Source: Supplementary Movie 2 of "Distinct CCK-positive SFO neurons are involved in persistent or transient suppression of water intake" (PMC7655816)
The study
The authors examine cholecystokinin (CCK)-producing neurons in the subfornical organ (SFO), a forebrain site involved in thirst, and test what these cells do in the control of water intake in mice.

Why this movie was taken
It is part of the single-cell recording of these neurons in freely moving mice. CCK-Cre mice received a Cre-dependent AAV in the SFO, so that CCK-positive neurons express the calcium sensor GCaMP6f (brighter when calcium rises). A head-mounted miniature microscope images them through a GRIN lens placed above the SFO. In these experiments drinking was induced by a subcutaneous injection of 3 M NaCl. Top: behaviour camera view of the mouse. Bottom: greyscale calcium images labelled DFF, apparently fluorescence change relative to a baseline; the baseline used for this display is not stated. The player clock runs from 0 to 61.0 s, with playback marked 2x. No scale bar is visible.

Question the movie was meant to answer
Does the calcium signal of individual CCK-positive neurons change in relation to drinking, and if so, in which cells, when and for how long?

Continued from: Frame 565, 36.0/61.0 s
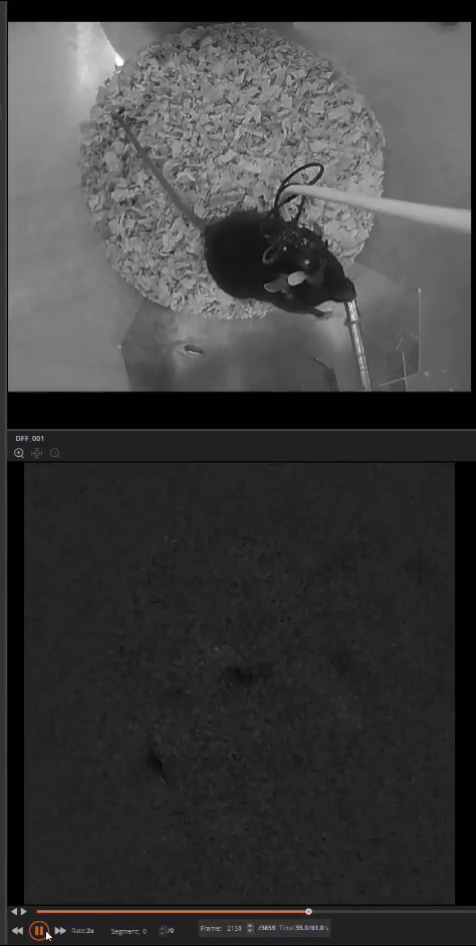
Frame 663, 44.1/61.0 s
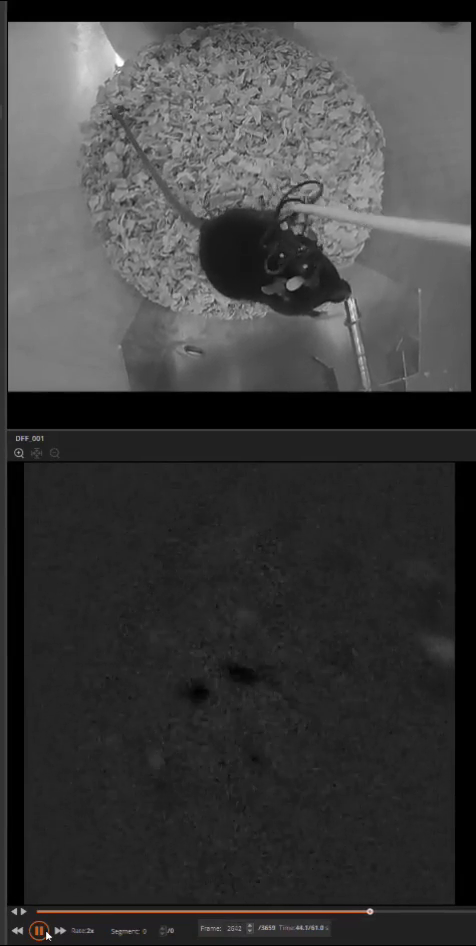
The CCK core no longer fires as a group, although the mouse spends most of this time with its snout at the tube tip; the snout slips to the side near 38.9 s and the cable hides the tip for about half a second after that. The central pair stays below baseline, and by about 38.7 s the cell beside it has dropped close to its level before drinking, so firing in these core cells has probably fallen further. They remain dark at 44.1 s, after nearby bright cells have faded, so image processing around bright neighbours is an unlikely sole cause.

Activity moves to a different pair of cells. The lowest cell and the uppermost one, beyond the central pair, rise together at about 37.9 s, fade, and rise together again at about 42.3 s, each time within 0.2 s of each other and with the processes of both briefly lit. Their signals track closely through these events while the central pair stays flat or low, so they probably share an input that the core does not receive then, or drive one another. Both are faint by 44.1 s, when an edge cell is active.

Tube proximity thus does not suffice for the core response. Paused licking, adaptation or declining thirst could explain the loss; licks remain unresolved.

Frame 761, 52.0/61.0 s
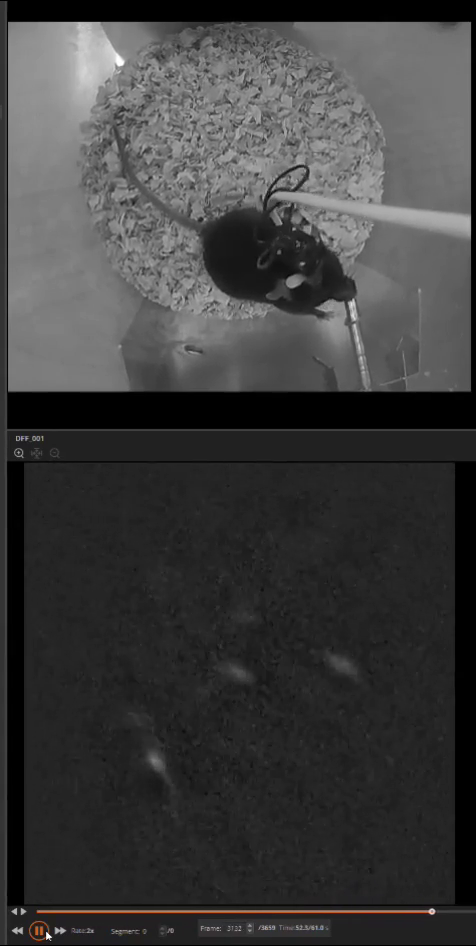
The CCK neurons fire as a group for a third time, again only after the mouse has returned to the tube. It is turned away from about 44.6 to 48 s, and no group response follows: the edge cell fades, a neighbour of the lower core cell gives one brief burst as the turn begins, and the lower cells sink below baseline. A single far-off cell brightens at about 48 s as the head swings back. The snout regains the tip at about 48.3 s, yet the core cells stay dark until about 50.5 s. A cell well to the side of the central pair then leads, as it did in the first response. By about 50.9 s the central pair, the cell beside it and the lower core cell are bright with long processes, and the lowest and uppermost cells join. The lag of about 2.2 s matches those of the earlier visits.

This recovery makes bleaching or lasting loss of thirst a poor explanation for the earlier silence. A renewed drinking bout after a pause fits better, though licks remain unresolved.

The group narrows within about 1.3 s: one of the pair and the lower core cell fall near baseline, while the lowest cell peaks late, near 51.7 s. Shared input probably starts the response, with each cell then following its own course.

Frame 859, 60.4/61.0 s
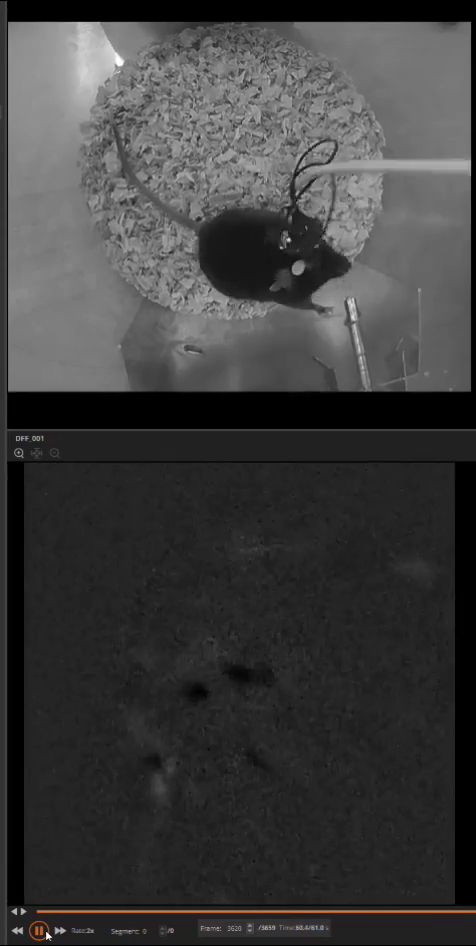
The third group response of the CCK neurons ends while the mouse still has its snout at the tube tip. By about 53.4 s the central pair is back below baseline, so this response lasted about 3 s. The pair stays dark through 59 s of the record, with the snout still at the tip, and after the mouse lifts away by 60.4 s; leaving the tube therefore did not end the response.

Scattered cells stay active after it. An edge cell and a far-off one start together near 54.5 s, a neighbour of the lower core cell bursts near 55.3 s and again around 57.4 s, and the lowest and uppermost cells make a small joint rise near 57.7 s, repeating their earlier pairing. Cells beside and below the lowest dark one follow from about 58.4 s. These are small sets with their own timing rather than the core group; some coincide, so limited shared input is possible.

Across three visits, the core cells rise after arrival and fall silent before the final departure. That fits a brief signal probably linked to licking or swallowing rather than a slow readout of blood sodium or a marker of tube position. With licks unresolved, the movie cannot say whether each fall reflects a pause in drinking, adaptation or inhibition.

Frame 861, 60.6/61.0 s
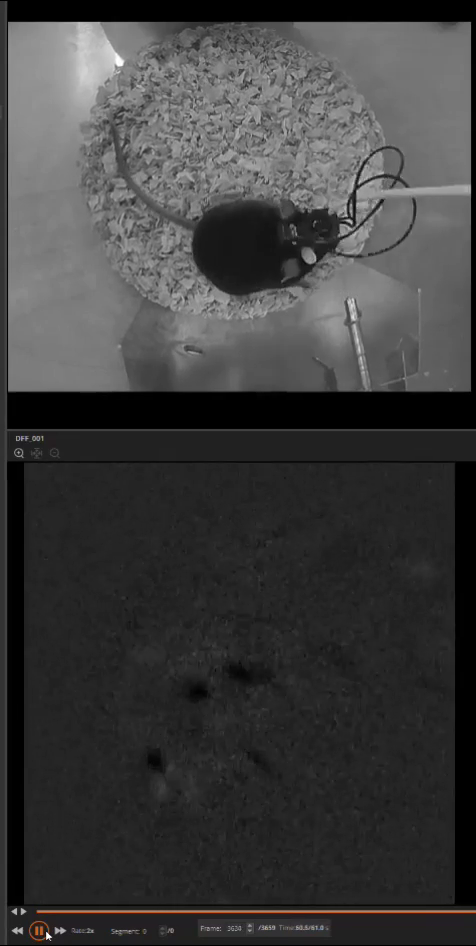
The CCK neurons are close to the quiet, mostly dark state in which the recording began. The central pair stays below baseline, and the only clear activity left is the cell below the lowest dark one, which loses over a third of its brightness within about 0.2 s, while a faint far-off patch dims too. Most of the isolated bursts in this recording take about half a second to a second to halve, so this drop is faster than calcium clearance usually looks here. It also comes as the mouse swings its head away from the tube and the cable whips round, so a small focus change is at least as likely as an end of firing.

The lowest dark cell deepens as its neighbour fades. This probably reflects less stray light from that neighbour, or the same focus change, not new inhibition. The central pair keeps its place, so any shift is small.

Like the earlier turns, this one recruits no group response, which again argues against head movement or cable pull as the driver of the three group activations.

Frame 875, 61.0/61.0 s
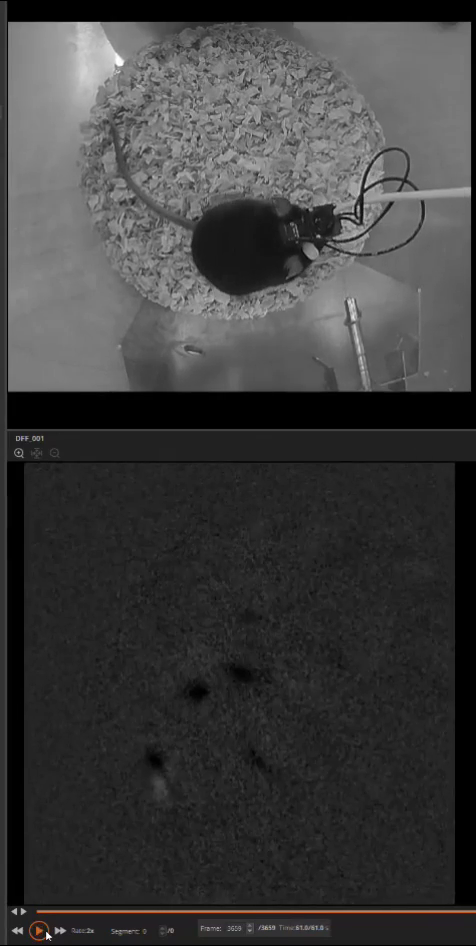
The CCK neurons end the recording with the core group silent and one or two cells still weakly active. The cell below the lowest dark one is back at its earlier brightness within about 0.2 s once the head stops swinging, and a fainter neighbour shows briefly with it and is gone by the last frame. A dip and recovery this quick, matched to the swing, is most simply a passing focus change over a cell that stayed active, though a few more spikes could add to the rise.

The central pair and the lower dark cells stay below baseline while the mouse remains on the bedding, away from the tube, so this weak activity is neither a group response nor tied to drinking there. The player has stopped by the end, so the final steadiness says nothing about the cells.

Overall, the movie shows brief, repeatable group activity during tube visits over a background of sparse bursts. Confirming a link to drinking would need lick times.

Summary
The SFO senses blood sodium and osmolality. From other work, drinking quiets its thirst neurons before the blood is corrected, and local GABAergic neurons restrain intake [PMC6014472]. Here GCaMP6f reports calcium in individual CCK neurons after a salt load. Each cell's signal averages close to zero over the recording, so the baseline is probably that average and dark cells are below their own mean, not necessarily inhibited. Before the tube visit (0–8 s), a core group sat dark while other cells showed short, staggered bursts, including one during the approach (8.1 s). The mouse reached the tube at 8.3 s. From 10.7 s the core cells rose together with their processes lit, then came in three waves (about 12, 15 and 19 s) interrupted by two brief head lifts, and fell below baseline by about 22 s. They fired again from 29.3 s and 50.5 s, each time about 2 s after the snout regained the tube, and fell within a few seconds while the mouse was still there. Other cells kept bursting singly or in small sets. By 61 s the opening dark pattern had largely returned. Such repeated, rapid switching suggests a fast signal from licking or swallowing, probably added to any slower body fluid signal.

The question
Partly answered. A core subset, the central pair, the cell beside it and the lower core cell, rose in each of three tube visits with a lag of 2.1–2.3 s. The lowest and uppermost cells joined the first response, the uppermost late, and the third, but not the second. The first response lasted about 11 s in waves; the second about 2.5 s with weaker after-rises to 34 s; the third about 3 s. All ended before departure, and the core was dark at the tube at 38.7 and 44.1 s. Walking and turning recruited no group response (6.6, 61.0 s). Other cells fired outside visits, so not every cell is drinking-linked. The movie's title card says water intake, but individual licks are unresolved, so a link to drinking is likely but unproven, in one animal without a dry-spout control.

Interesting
First, the group starts about 2 s after the snout reaches the tube, on all three visits. It could be counting licks, or responding to swallowing or throat filling. Lick onset is unknown, so confidence is moderate. Align calcium to a lickometer, and compare water, saline, an empty spout and intragastric infusion.

Second, the waves of the first response fit interrupted drinking: the snout left the tube twice (about 11.8–12.4 and 15.2–16.8 s), and the core rose again 1–2 s after each return. Yet its last fall, and the shorter later responses, came with the snout mostly at the tube. Pauses in licking, adaptation or declining thirst could cause this. Confidence is low with so few events, although the third response argues against bleaching as the main cause. Fixed-length water access at different thirst levels would separate these causes.

Third, the lowest and uppermost cells form a pair of their own. They rose together near 37.9 and 42.3 s while the core stayed dark, and weakly again near 57.7 s. Other cells burst alone, one during the approach. CCK neurons may therefore include sets with separate inputs, perhaps some sensitive to cues or arousal. Confidence is moderate that their timing differs, low for the cause. Track the same cells across days with cue-only and novelty trials, then identify them by marker staining.

